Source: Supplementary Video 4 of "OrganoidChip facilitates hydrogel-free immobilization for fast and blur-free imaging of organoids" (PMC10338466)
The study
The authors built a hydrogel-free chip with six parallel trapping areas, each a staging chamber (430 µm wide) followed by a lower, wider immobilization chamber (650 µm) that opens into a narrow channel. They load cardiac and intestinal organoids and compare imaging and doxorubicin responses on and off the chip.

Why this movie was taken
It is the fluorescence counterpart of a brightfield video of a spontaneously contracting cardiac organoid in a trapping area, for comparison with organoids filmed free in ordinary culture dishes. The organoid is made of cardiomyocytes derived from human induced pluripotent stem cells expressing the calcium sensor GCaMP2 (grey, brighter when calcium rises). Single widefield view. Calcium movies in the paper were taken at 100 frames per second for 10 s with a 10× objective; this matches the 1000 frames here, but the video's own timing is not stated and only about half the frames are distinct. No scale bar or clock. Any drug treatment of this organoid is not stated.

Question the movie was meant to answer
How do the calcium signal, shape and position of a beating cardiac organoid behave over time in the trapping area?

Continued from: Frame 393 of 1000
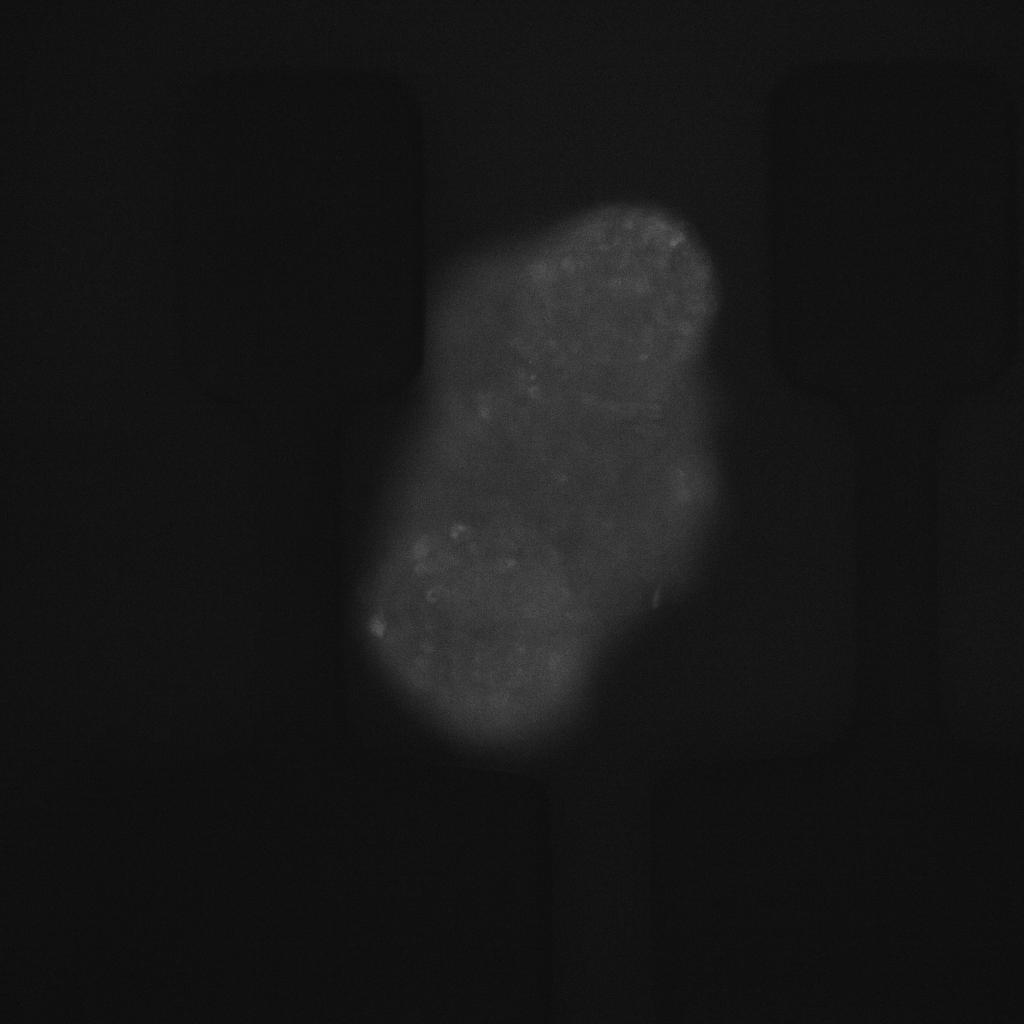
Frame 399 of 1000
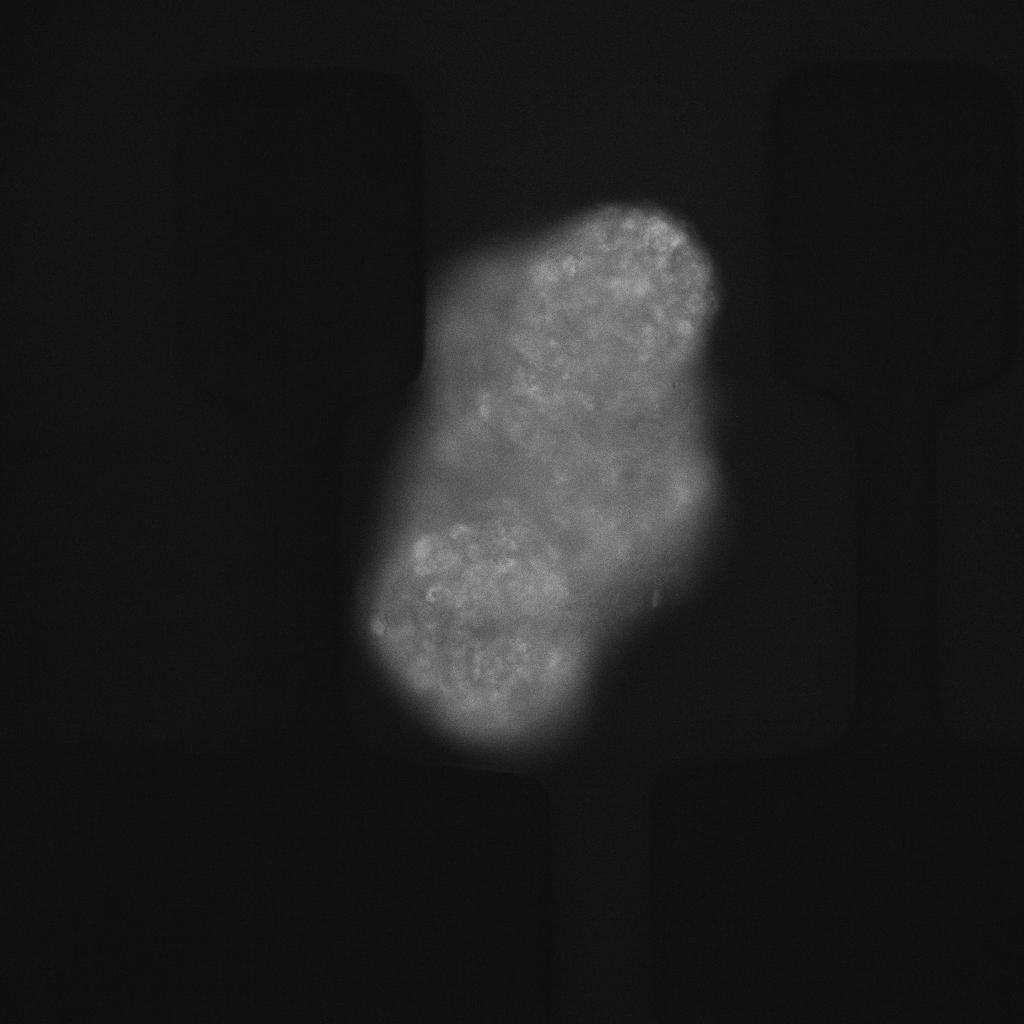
The organoid is well into its third beat, confirming that the modest brightening at frame 393 was an early upstroke. Cardiomyocytes in both lobes and the middle flank again load calcium together. GCaMP2 climbs steeply to about frame 396, then more gradually to frame 399, with no travelling front or leading site. The slowing is clearest in the lower lobe and waist, where most sarcoplasmic reticulum release has probably occurred and removal may be starting to offset it; the upper lobe and flank are still climbing firmly. Slow sensor binding and repeated video frames make the exact shape of the rise unreliable.

Three upstrokes about 166 to 170 frames apart now support a regular rhythm, and similar recruitment each time fits a dominant pacemaker driving electrically coupled tissue. The lower lobe is not yet falling, so its earlier relaxation cannot be tested in this beat.

The lower lobe has begun to shorten, its cells about 2 µm nearer the waist, while the upper lobe has hardly moved, so contraction again trails the calcium rise. The lower-flank speck again shows no flare of its own.

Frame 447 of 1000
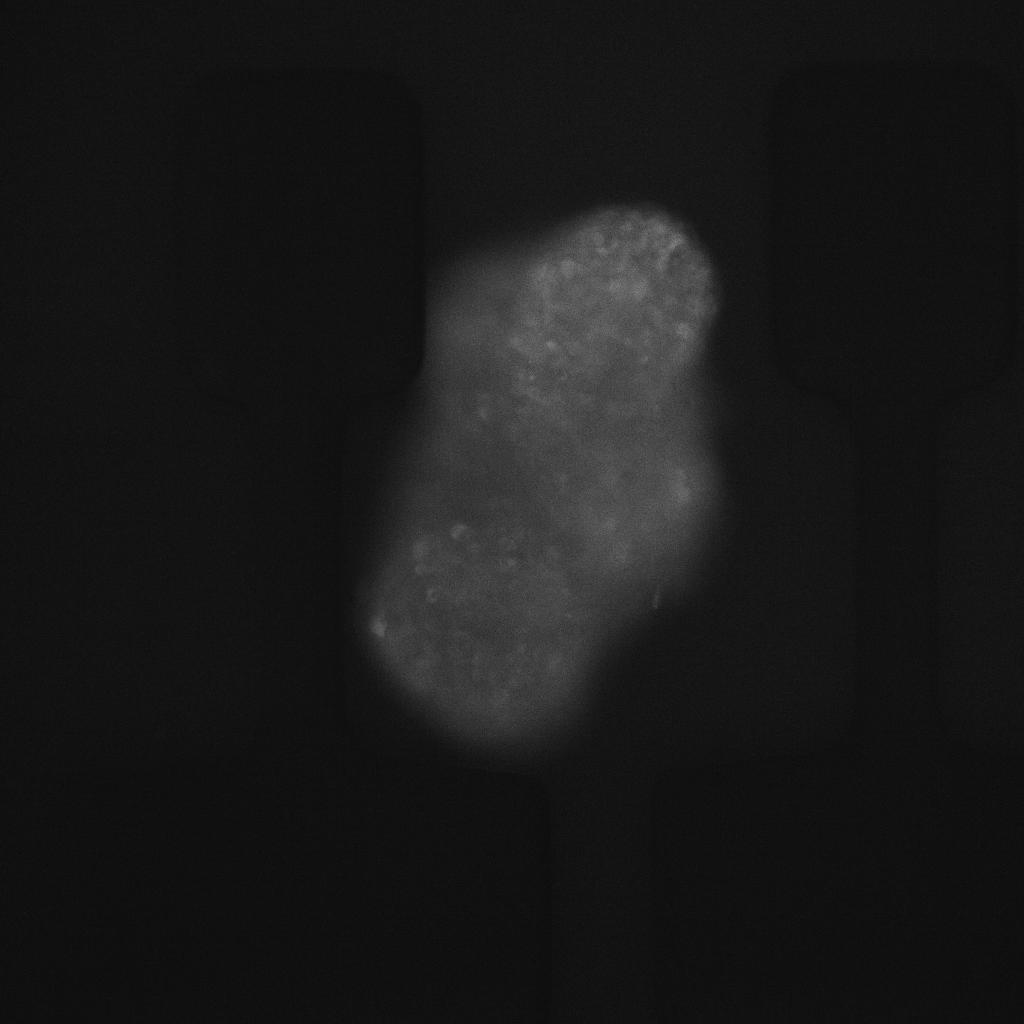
The organoid passes through the peak of its third beat, contracts and relaxes in the same regional order as before. The lower lobe's GCaMP2 signal crests near frame 405 and is fading by frame 415, while the upper lobe and middle flank peak about frame 414, stay bright at 423, then fall. By frame 447 the lower lobe is close to rest and the upper lobe is still clearing.

All regions carry the same sensor, so slow GCaMP2 binding alone is unlikely to explain the difference. A longer action potential plateau that sustains calcium entry probably delays the peak in the upper lobe and flank; slower removal is less likely, because all regions fall at about the same rate once they start. The tissue between the lobes on the side away from the bright flank dims early with the lower lobe, so the border crosses the waist obliquely, perhaps following an old fusion boundary.

The lobes again converge on the waist, the lower by about 4 µm near frame 415 and the upper by about 6 µm near frame 427. At frame 447 the lower lobe is nearly back while the upper lobe is still shortened by almost 4 µm, so relaxation of shape follows the regional order of calcium.

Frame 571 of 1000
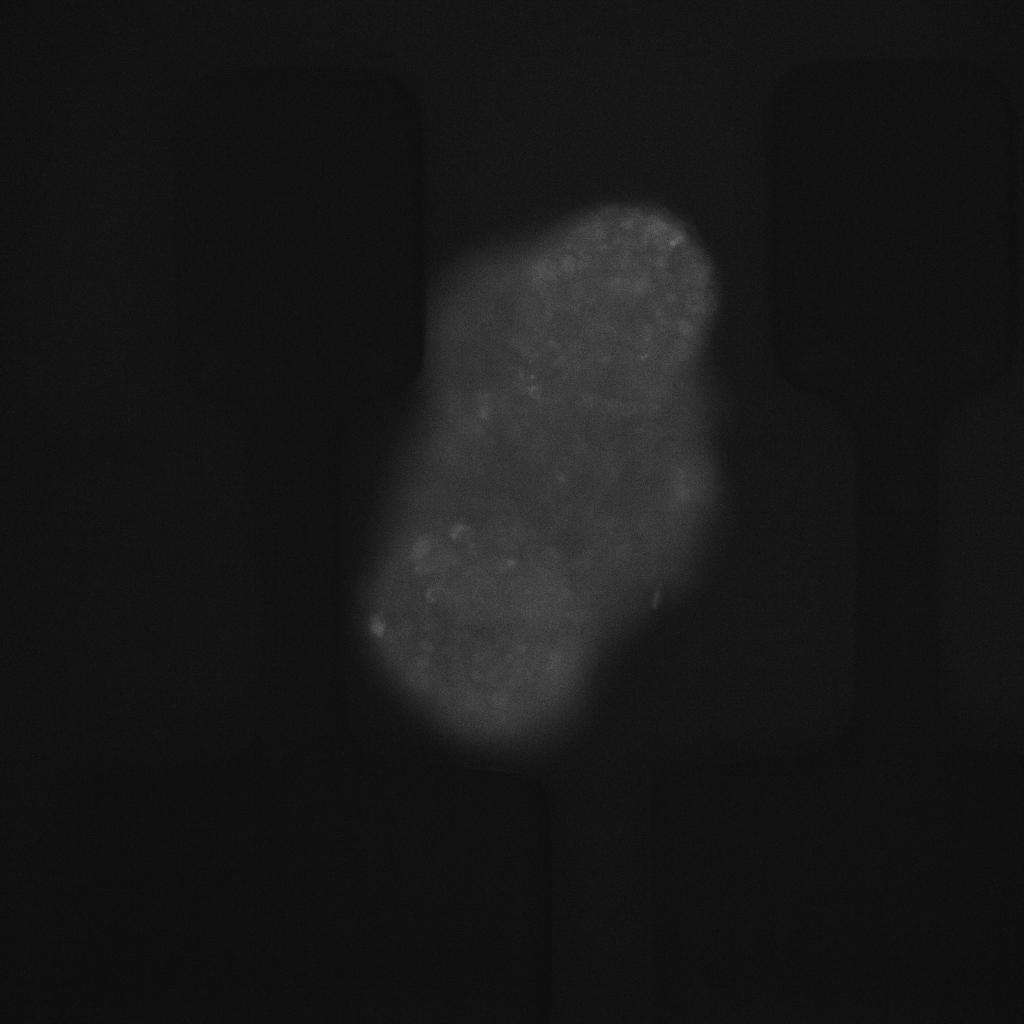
The organoid clears the calcium of its third beat, rests, and probably begins a fourth. The upper lobe and middle flank lose most of their remaining GCaMP2 signal by frame 468, and the tissue stays dim and nearly even from about frame 488 to 550, apart from the small late creep in the lower lobe and waist. At frame 571 both lobes and the middle are modestly brighter than at any point in that rest, much as at frame 393, so this is probably another early upstroke with joint recruitment.

The third interval would then be about 178 frames, after roughly 166 and 170 (about 1.8 s, then 1.7 s for both earlier ones, at the paper's rate). The rhythm is still fairly regular but may be slowing slightly, with pacemaker-like cells taking longer to reach threshold. Cooling, excitation light or ordinary beat-to-beat variation could do this, and three intervals make the trend tentative.

Resting calcium shows no visible build-up, and the outline and landmarks return to the same positions, so the trapped organoid is not drifting.

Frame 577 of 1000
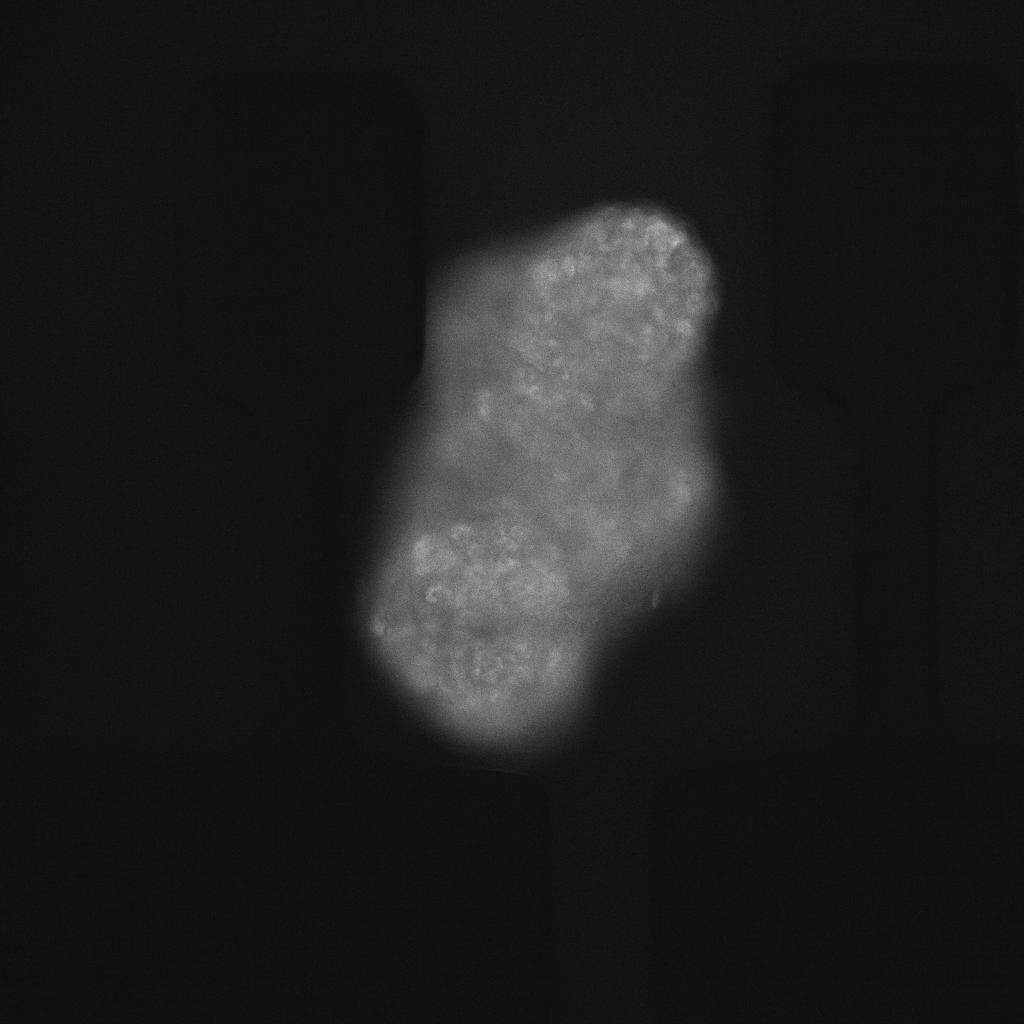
The organoid is firing its fourth beat, confirming that frame 571 caught an early upstroke. Cardiomyocytes in both lobes, the waist and the middle flank load their cytosol with calcium together, and GCaMP2 climbs at every distinct step to frame 577 with no front sweeping across the tissue. The interval since the third upstroke therefore stands at about 178 frames, the longest so far. The gentle slowing remains possible, but three intervals cannot separate a trend from ordinary variation in how fast pacemaker-like cells reach threshold.

The lower lobe's cells become distinct at least as early as the upper lobe's and are already bright by frame 575, while the tissue between them stays somewhat dimmer. Uneven focus and sensor expression could explain that, so it does not identify a pacemaker site. The regional difference in relaxation cannot be tested until the signal falls.

The lower lobe's cells have started toward the waist, by about 2 µm, before the upper lobe moves, so shortening again trails calcium and begins in the lower lobe. The lower-flank speck is overtaken by its brightening neighbours rather than flaring.

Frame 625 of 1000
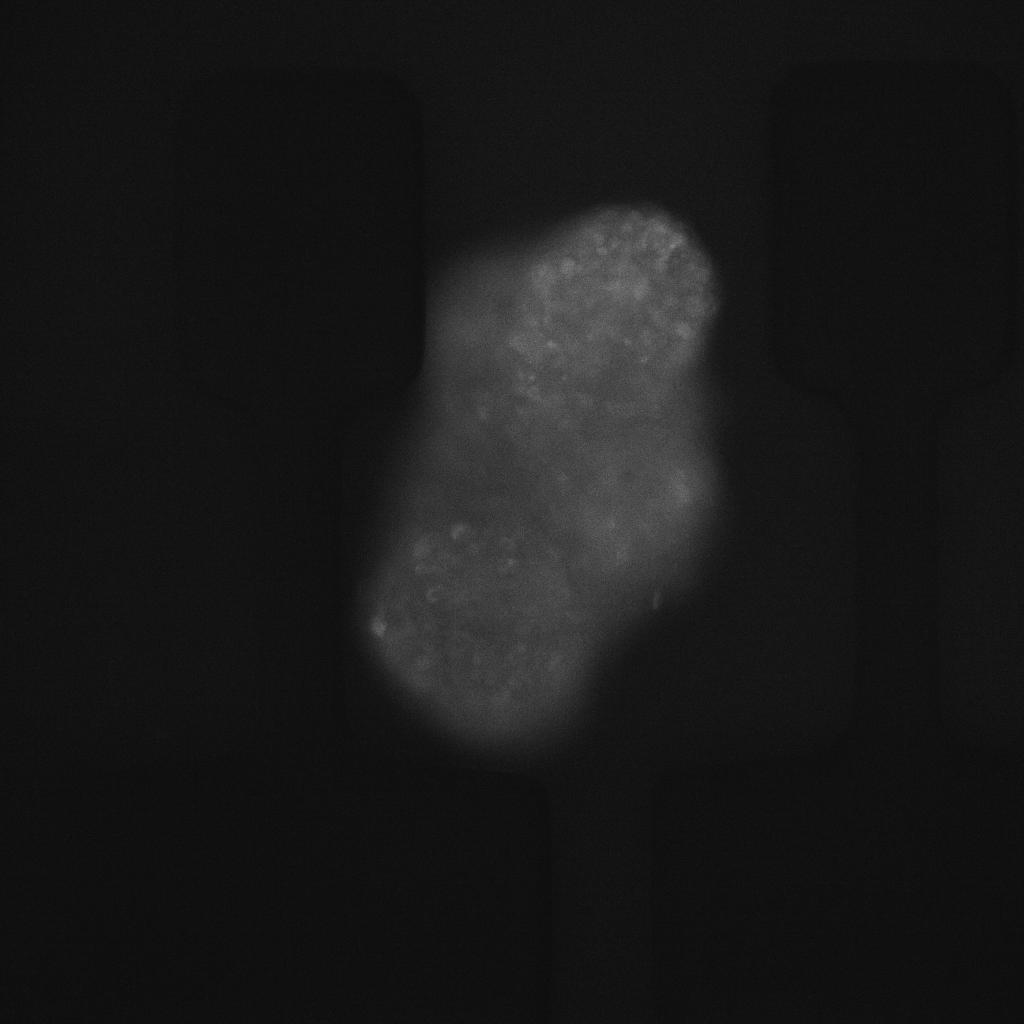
The organoid peaks, contracts and relaxes in its fourth beat, with the same regional order as before. The lower lobe's GCaMP2 signal crests near frame 582 and is fading by 593, when the upper lobe and middle flank are about at their brightest. These regions stay bright at 601, then fall. By frame 625 the lower lobe is close to rest while the upper lobe is still clearing calcium. The waist opposite the flank again dims early with the lower lobe, so the oblique border is reproducible.

Counted from the early upstroke, the peaks and decay closely match the third beat, despite the longer interval before this one. Any slowing therefore probably lies in diastole, as pacemaker-like cells approach threshold, rather than in calcium release or removal. Marked cooling would be expected to slow SERCA and the exchanger too, so it looks less likely, although small changes would escape this sampling.

Shortening also matches: the lobes converge by about 10 µm in all, greatest near frame 603, and at frame 625 the upper lobe has yet to return.

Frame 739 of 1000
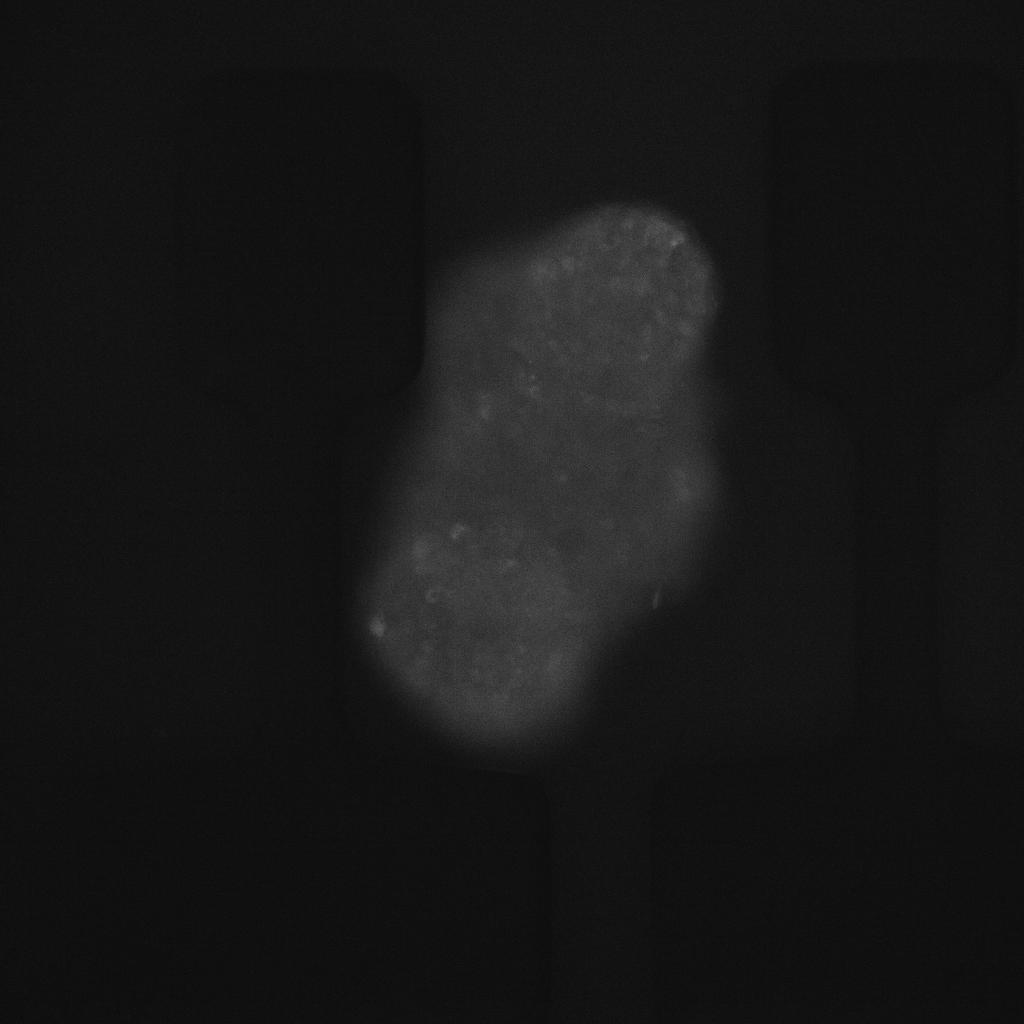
The organoid clears the calcium of its fourth beat, rests, and probably begins a fifth. The upper lobe and middle flank lose most of their remaining GCaMP2 signal by frame 644, and the tissue stays dim and nearly even from about frame 663 to 720. At frame 739 both lobes and the tissue between them are modestly brighter than during that rest, much as at frames 393 and 571, so this is probably another early, joint upstroke.

The fourth interval would then be about 168 frames, after roughly 166, 170 and 178. The slowing I suggested at frame 571 therefore does not continue. The intervals more likely vary by a few percent around 1.7 s at the paper's rate, as expected from small differences in how fast pacemaker-like cells reach threshold. This also weakens progressive cooling or light damage as explanations.

No local flare or wave interrupts the rest, but the lower lobe and waist creep up by 2 to 3 per cent before the upstroke, as before every earlier beat, while the upper lobe and flank hardly change. The outline and landmarks again return to the same positions.

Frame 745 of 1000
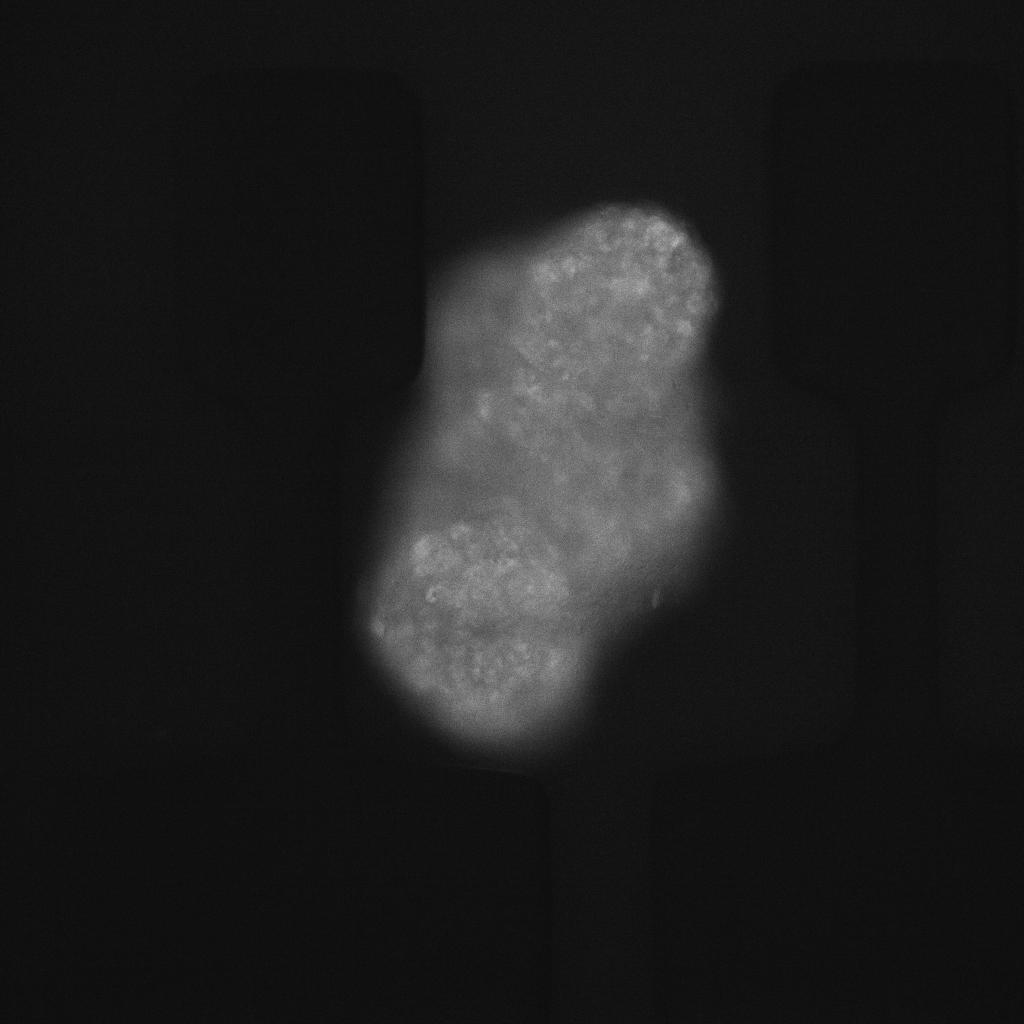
The organoid is firing its fifth beat, confirming that frame 739 caught an early upstroke. Cardiomyocytes in both lobes, the waist and the middle flank load calcium together, and GCaMP2 keeps climbing to frame 745, roughly doubling in displayed brightness over about 60 ms at the paper's frame rate. Both lobes have already brightened by frame 740, so no region can be named as the leader of the upstroke. Five joint upstrokes without a skipped or partial beat make independent lobe pacemakers unlikely; one dominant pacemaker driving coupled tissue remains the simplest explanation.

The steep rise again fits L-type entry triggering sarcoplasmic reticulum release, blurred by slow sensor binding. Neither lobe is yet falling, so the regional difference in relaxation is untested in this beat.

Mechanical shortening is just starting, with the lower lobe's cells about 2 µm nearer the waist and the upper lobe still in place. The lower-flank speck and the marginal sliver show no clear transient.

